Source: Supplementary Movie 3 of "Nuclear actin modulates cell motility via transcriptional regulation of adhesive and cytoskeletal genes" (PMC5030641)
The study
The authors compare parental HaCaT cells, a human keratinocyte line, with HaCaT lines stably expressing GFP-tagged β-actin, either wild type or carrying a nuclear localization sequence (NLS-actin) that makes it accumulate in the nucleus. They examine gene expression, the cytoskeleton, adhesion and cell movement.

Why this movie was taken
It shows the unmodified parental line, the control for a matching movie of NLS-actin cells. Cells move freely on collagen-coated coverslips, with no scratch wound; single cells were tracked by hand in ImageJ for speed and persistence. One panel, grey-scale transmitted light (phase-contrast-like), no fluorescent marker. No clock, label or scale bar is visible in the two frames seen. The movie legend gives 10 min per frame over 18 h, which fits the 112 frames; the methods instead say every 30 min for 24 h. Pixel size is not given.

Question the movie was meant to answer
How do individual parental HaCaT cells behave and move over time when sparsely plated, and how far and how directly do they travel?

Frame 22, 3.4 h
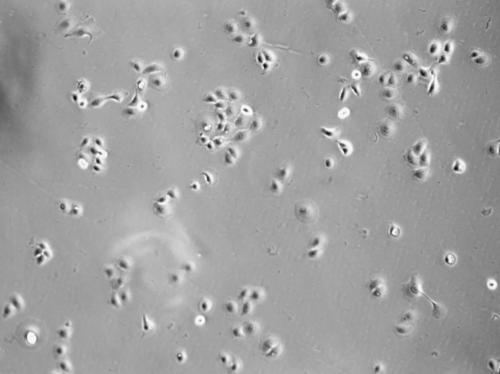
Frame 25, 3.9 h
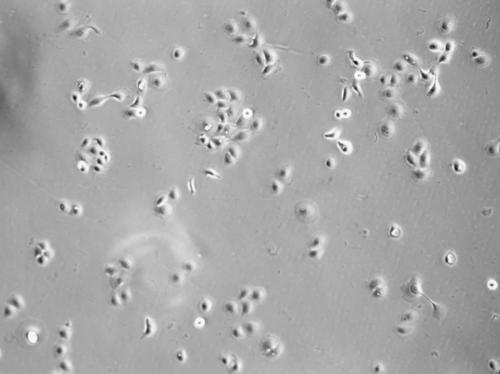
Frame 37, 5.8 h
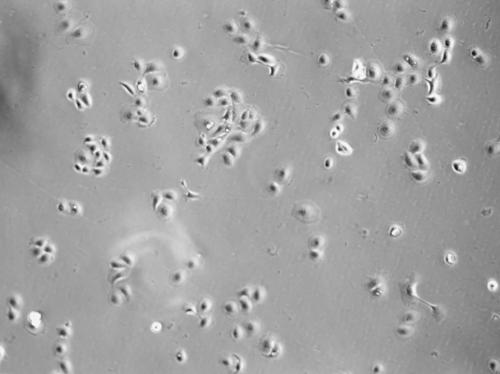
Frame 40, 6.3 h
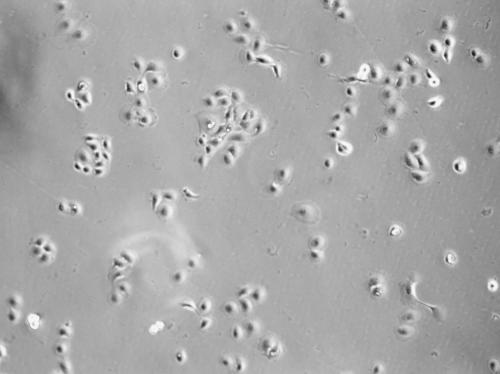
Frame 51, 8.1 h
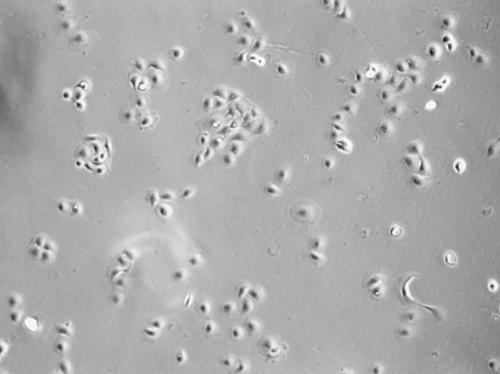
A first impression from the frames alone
Crescent shape often precedes mitotic rounding, so polarity may peak just before division. Seen: several cells became narrow crescents with one bright edge and then rounded. The crescent right of the island (3.1-3.9 h) was round by 4.5 h. The lower-margin crescent (5.0 h) was round by 5.5 h. The base cell of the right-hand column (crescent about 11.7-12.8 h) was round by 13.8 h, and the cell above it (about 15.4-16.9 h) by 17.4 h. The upper-left star cell was a crescent at 15.6 h and round by 17.8 h. All but the star cell were later seen as doublets. The notes read mitosis as interrupting crawling; a premitotic phase of raised contractility or loosened adhesion could instead produce the crescent. Known: adhesions change through G2 before rounding in other cultured cells. Counterexample: the solitary cell beside the south-eastern pair became a crescent near 12.2 h and relaxed without rounding. Crescents are common, so chance is a real alternative.

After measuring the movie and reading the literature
Most cells are not crescents before dividing
In this movie of human skin cells about 5 to 7 of 27 cells were narrow or curved in the hour before they rounded up to divide, while about 20 were compact ovals, and measured shape did not differ clearly from that of other cells in the same frames.

Before dividing, most cultured animal cells let go of the surface and become spheres. The first reader saw several HaCaT keratinocytes that looked like crescents shortly before this and asked whether polarity peaks just before division.

First, what could not be tested: contractility, adhesion and cell-cycle stage are not visible in this movie, and no independent blind scorer was available. The proposed mechanism is therefore untested.

The individual sequences exist. All five named cells rounded; three were clear crescents. The cell right of the island and the lower-margin cell became bright rings within one or two frames and later two daughters. The star cell was a crescent, relaxed, curved again and rounded just before the movie ended. The two right-column cells are better described as oval or bowed. The counterexample is also real.

The generalisation is not supported. Of 27 roundings followed from interphase in Movie 3, about 20 began as compact ovals and five to seven as narrow or curved cells. Against about 100 cells in the same frames, premitotic cells sat near the middle for elongation, concavity and bend, with 3 of 25 metric crescents against 3.9 expected. Cells did not change significantly between 2-4 h and the last hour before rounding. In reverse, crescents were followed by rounding within three hours no more often than other shapes, about 3-4% in either class. This meets the first reader's own refutation criterion. The metric found the two clearest crescents but missed others, so it cannot exclude a small subgroup.

Some measurements lean the other way. Scoring shuffled crops by eye found crescents in 3 of 27 premitotic against 3 of 81 control crops, and 5 of 27 against 4 of 81 in a second draw (p 0.16 and 0.04, uncorrected). I had already seen the premitotic galleries, so recognition could have biased this. Crescent frames rose from 6% at 2-4 h to 14% at 1-2 h before rounding, then fell to 8% in the last hour, and speed was slightly high in the last hour (p=0.06). In Movie 4 (NLS-actin, 29 roundings), neither hand scoring (2 of 29 against 4 of 87) nor measurement showed enrichment. Movie 1 is not testable.

The best explanation, by inference, is that crescents are common interphase shapes that mitosis sometimes interrupts. The nearest known result is loss of adhesion during G2 in HeLa and U2OS cells; HeLa rounding takes about 14 minutes. Neither predicts an hour-long crescent.

The source paper uses this movie for speed and directionality only; Figure 4 and Figure S1 show nothing on shape before division.

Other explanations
1. A true premitotic polarised phase from contractility or loosened adhesion, in a minority of cells: about 10-12%. For: cells 8, 9, 10, 11 and 40, the hand-score lean, and the rise in crescent frames between 4-2 h and 2-1 h before rounding. Against: no group shift, no within-cell change, no excess in the reverse test, no repeat in Movie 4. G2 loss of adhesion is known in HeLa and U2OS (PMC6122981), but does not predict a crescent; adhesion and contractility are not visible here.
2. First minutes of mitotic retraction caught at 10 min sampling: about 5%. For: one-frame spindle or lens shapes at -1 (#18 f70, #25 f87, #33 f100); rounding takes about 14 min in HeLa (PMC3763371). Against: the clear crescents last 30 min to over 1 h.
3. Optical effect (one bright edge from the phase-like image): about 3-5% as the whole cause. It helps explain the bright rim of the two right-column cells, not the bent bodies of #8 and #9.
4. Isolated motile cells behave differently from clustered cells: not separated here; could explain the Movie 3 hand-score lean.

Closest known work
Nearest: PMC6122981 (opened; JCB 2018): adhesion area falls and actin becomes peripheral during G2, before retraction and rounding, in HeLa, with similar results in U2OS. Same: preparation before rounding. Differs: adhesion stain, no crescent shape in the passages read, not HaCaT. Left as new: at most an unproven crescent excess in a minority of HaCaT cells.
PMC3763371 (opened, passages; Dev Cell 2012): HeLa rounding takes 13.6 min and begins in early prophase, about 6 min before envelope breakdown; fits the one-to-two-frame rounding seen here.
Snippets only, not opened: PMC4910015 (edge retraction during mitotic rounding correlates with spindle axis), PMC7619237 (interphase morphology defines the mode of mitosis), PMC9106588 (CDK1-cyclin B1 drives focal adhesion disassembly at mitotic entry).
No paper reporting crescents before mitosis in HaCaT appeared in the searches.

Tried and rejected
Simple bright-blob detection: picked up bright cell edges. Halo brightness: premitotic cells in Movie 3 were brighter than other cells in every bin back to 4 h (percentile 63-81); rejected as a premitotic sign because it is already present at 4 h, and detection by brightness, neighbours and crowding could produce it; only the rise to 81 in the last frame fits rounding itself. Lower concavity and crescent fraction of premitotic cells in Movie 4: not claimed as a depletion, because controls include crowded or merged cores and debris. Speed: in Movie 4 lower than controls 1-4 h before rounding but not in the last hour; not pursued. Excluded detections in Movie 3: persistent bright or dead cells (#1, 12, 13, 15, 16, 20, 22, 24, 32, 39), non-mitotic cells (#19, 35), unclear ones (#23, 30), and #5, the same cell as #3.

